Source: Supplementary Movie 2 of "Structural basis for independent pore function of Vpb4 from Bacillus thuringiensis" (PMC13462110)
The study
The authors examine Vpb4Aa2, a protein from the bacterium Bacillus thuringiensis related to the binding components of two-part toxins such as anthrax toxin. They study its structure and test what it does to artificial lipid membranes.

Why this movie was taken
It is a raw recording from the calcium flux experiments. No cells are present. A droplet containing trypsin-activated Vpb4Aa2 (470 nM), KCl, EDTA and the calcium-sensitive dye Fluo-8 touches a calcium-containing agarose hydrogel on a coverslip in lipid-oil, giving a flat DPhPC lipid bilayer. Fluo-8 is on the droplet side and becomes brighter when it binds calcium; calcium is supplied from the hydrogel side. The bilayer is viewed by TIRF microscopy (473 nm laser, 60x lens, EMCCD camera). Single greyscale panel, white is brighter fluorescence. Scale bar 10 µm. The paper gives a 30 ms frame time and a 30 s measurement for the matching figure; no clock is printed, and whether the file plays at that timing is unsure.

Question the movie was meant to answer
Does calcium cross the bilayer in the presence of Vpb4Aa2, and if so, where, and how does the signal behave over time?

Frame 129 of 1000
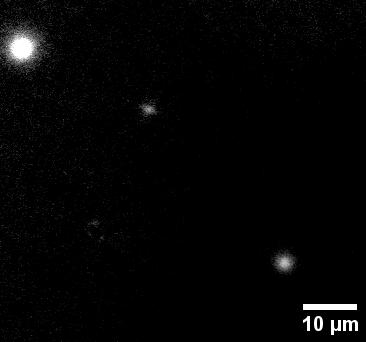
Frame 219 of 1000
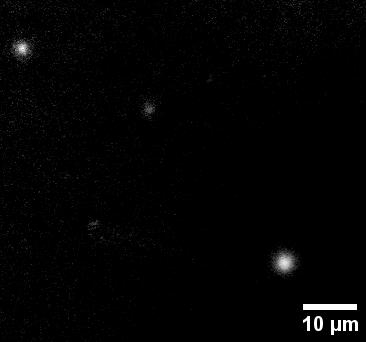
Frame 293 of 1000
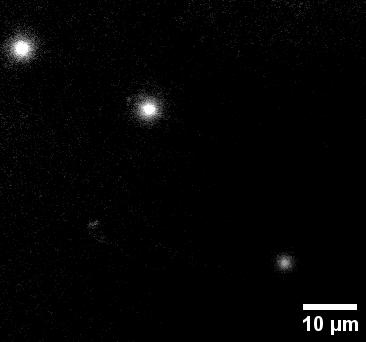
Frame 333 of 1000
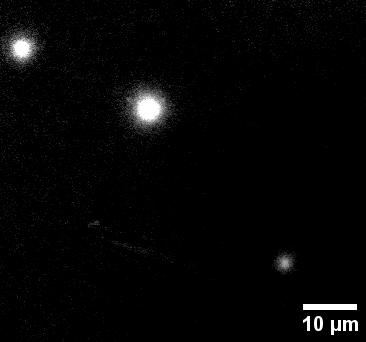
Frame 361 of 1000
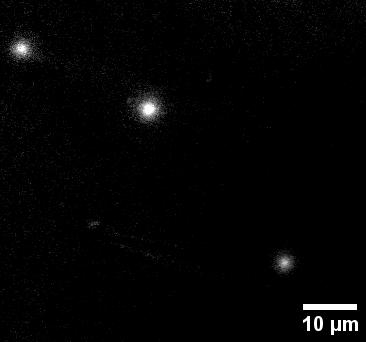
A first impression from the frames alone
The middle path passes from a low-flux mode to a high-flux mode and back, with fast flicker on top. The middle site is mostly faint to intermediate until about frame 286, jumps to saturation at 287-289, repeatedly reaches broad saturated levels until about 791, then is mostly silent or weak, with one strong burst at 895. Its usual late brightness (884, 970, 985) resembles the early brightness (86-257). A return to a similar low level suggests modal gating or a change between conductance states, rather than simple activation followed by bleaching. Recruitment and later loss of extra pores at the same spot would look similar.

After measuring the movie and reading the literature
One fixed toxin pore site leaks unevenly
At one fixed point in an artificial membrane, labelled by the authors as a single toxin pore, calcium leaks weakly, then strongly with interruptions, then more weakly than at first, and the signal looks like a slow continuous wander rather than a switch between two modes.

Three tests that this claim needs could not be run: counting the proteins at the spot, knowing the voltage, and a control recording. A fourth, whether there are separate modes, was run and came out against the claim.

One of three calcium sites in one movie rises and falls. After allowing for saturation, its median amplitude is 123 in frames 29-286, 1060 in 326-372, 834 in 497-560 and 40 in 793-999, with a nearly complete dropout near 483-495 and a sharp fall near 633. The authors' unsaturated trace shows the same course.

The description as two modes fails. Hidden Markov fits prefer five levels over two, but a continuous slow fluctuation with noise fits better than any of them at all three sites, and 40 of 40 simulated continuous signals also produced three to five false levels. The 'saturated' state is a display limit. The end is not like the beginning: it is about three times dimmer, with 73 of 104 late frames below the early middle range and 28 inside it. The particular late frames the reader named do look like early ones, and frames 633-680 come close to the early level. These fits rest on compressed 8-bit data sampled every 60 ms, with amplitudes inflated at the bright end.

The spot does not move appreciably. Across the switches its centre shifts 14-44 nm, and that of the control spot 19-34 nm; one epoch difference of 24 nm is statistically detectable, but the control drifts as much. A distant second pore is excluded; a tight cluster is not. The sites are not significantly correlated, and current recorded at the same time broadly follows summed fluorescence, so a change in ion flux is the likely source.

I favour graded flux at one immobile pore or compact oligomer (about 45%), with several touching pores close behind (about 35%). Cause and mechanism are untested. The point of interest is a contrast: the paper calls each spot an individual pore and stresses equal ~37 pA steps with little flicker, whereas this spot wanders over seconds. The paper's own -50 mV trace is also restless, so the contrast may only reflect voltage, which I did not find stated.

The trace is already plotted but not discussed. The nearest precedent, the TOM core complex, switches between three flux levels in the same kind of gel-supported bilayer, with gel contact implicated; perfringolysin O pores are stable there. This is a modest new example of known behaviour.

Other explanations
(1) Several pores or incomplete oligomers within about 50 nm, recruited, blocked or lost separately: about 35%. For: wide amplitude range, whole-pore block and unblock is the paper's main electrical behaviour, brightness differs strongly between sites. Against: no centroid shift beyond the control site's, but adjacent heptamers would not be resolved; no equal steps seen, though amplitudes are nonlinear. Not excluded.
(2) Local calcium supply, gel contact, oil/water layer or dye saturation: about 15%. For: a continuous slow process describes 3 of 3 sites best; streaks pass through the field. Against: the total current follows the summed signal, although that cannot assign the change to this site alone.
(3) Illumination, focus, bleaching or encoding: about 5%. Against: sites uncorrelated, no duplicate frames, the middle site brightens after being dim, top-left late is 72% of early. Display clipping does create the apparent 'saturated mode'.
(4) Simple activation then permanent loss: rejected because the signal returns repeatedly at one point; gradual run-down of the late level remains possible.

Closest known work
Nearest: PMC9114391 (opened, passages): TOM core complex in agarose-supported DPhPC bilayers with Fluo-8 and TIRF; spots switch reversibly between three flux levels, lower ones when immobilised on the gel, while Tom40 and OmpF stay nearly constant. Same: assay and reversible flux changes at one point. Differs: two-barrel complex, discrete levels, controls, no membrane potential.
PMC10086847 (opened, passages): perfringolysin O pores are very stable in the same kind of assay.
PMC4562663 (opened, passages): amyloid-beta pores in oocytes, TIRF calcium imaging, up to five permeability levels with Markov models.
PMC5381700 (opened, passages): listeriolysin O conductance classes and merging arcs.
PMC8687597 (opened, passages): related Vpb4Da2; no single-channel gating in the passages read.
PMC10418385 (not opened, abstract): review of beta-barrel gating.
Left as new: only the description of slow graded flux at one Vpb4Aa2 spot, already plotted by the authors.

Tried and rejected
Fixed-threshold centroids suggested a 0.5-1.1 px shift between dim and bright frames; it vanished at matched contour area, so it was halo asymmetry. Two-state HMM rejected; the five-state HMM from a check was my own first reading and did not survive comparison with a continuous model and 40 surrogates. TL-MID anticorrelation not significant. Converting fluorescence to pore number via Fig. 5d dropped: no stated potential or zero. Searches for Vpb4 gating and toxin modal gating gave no direct match.

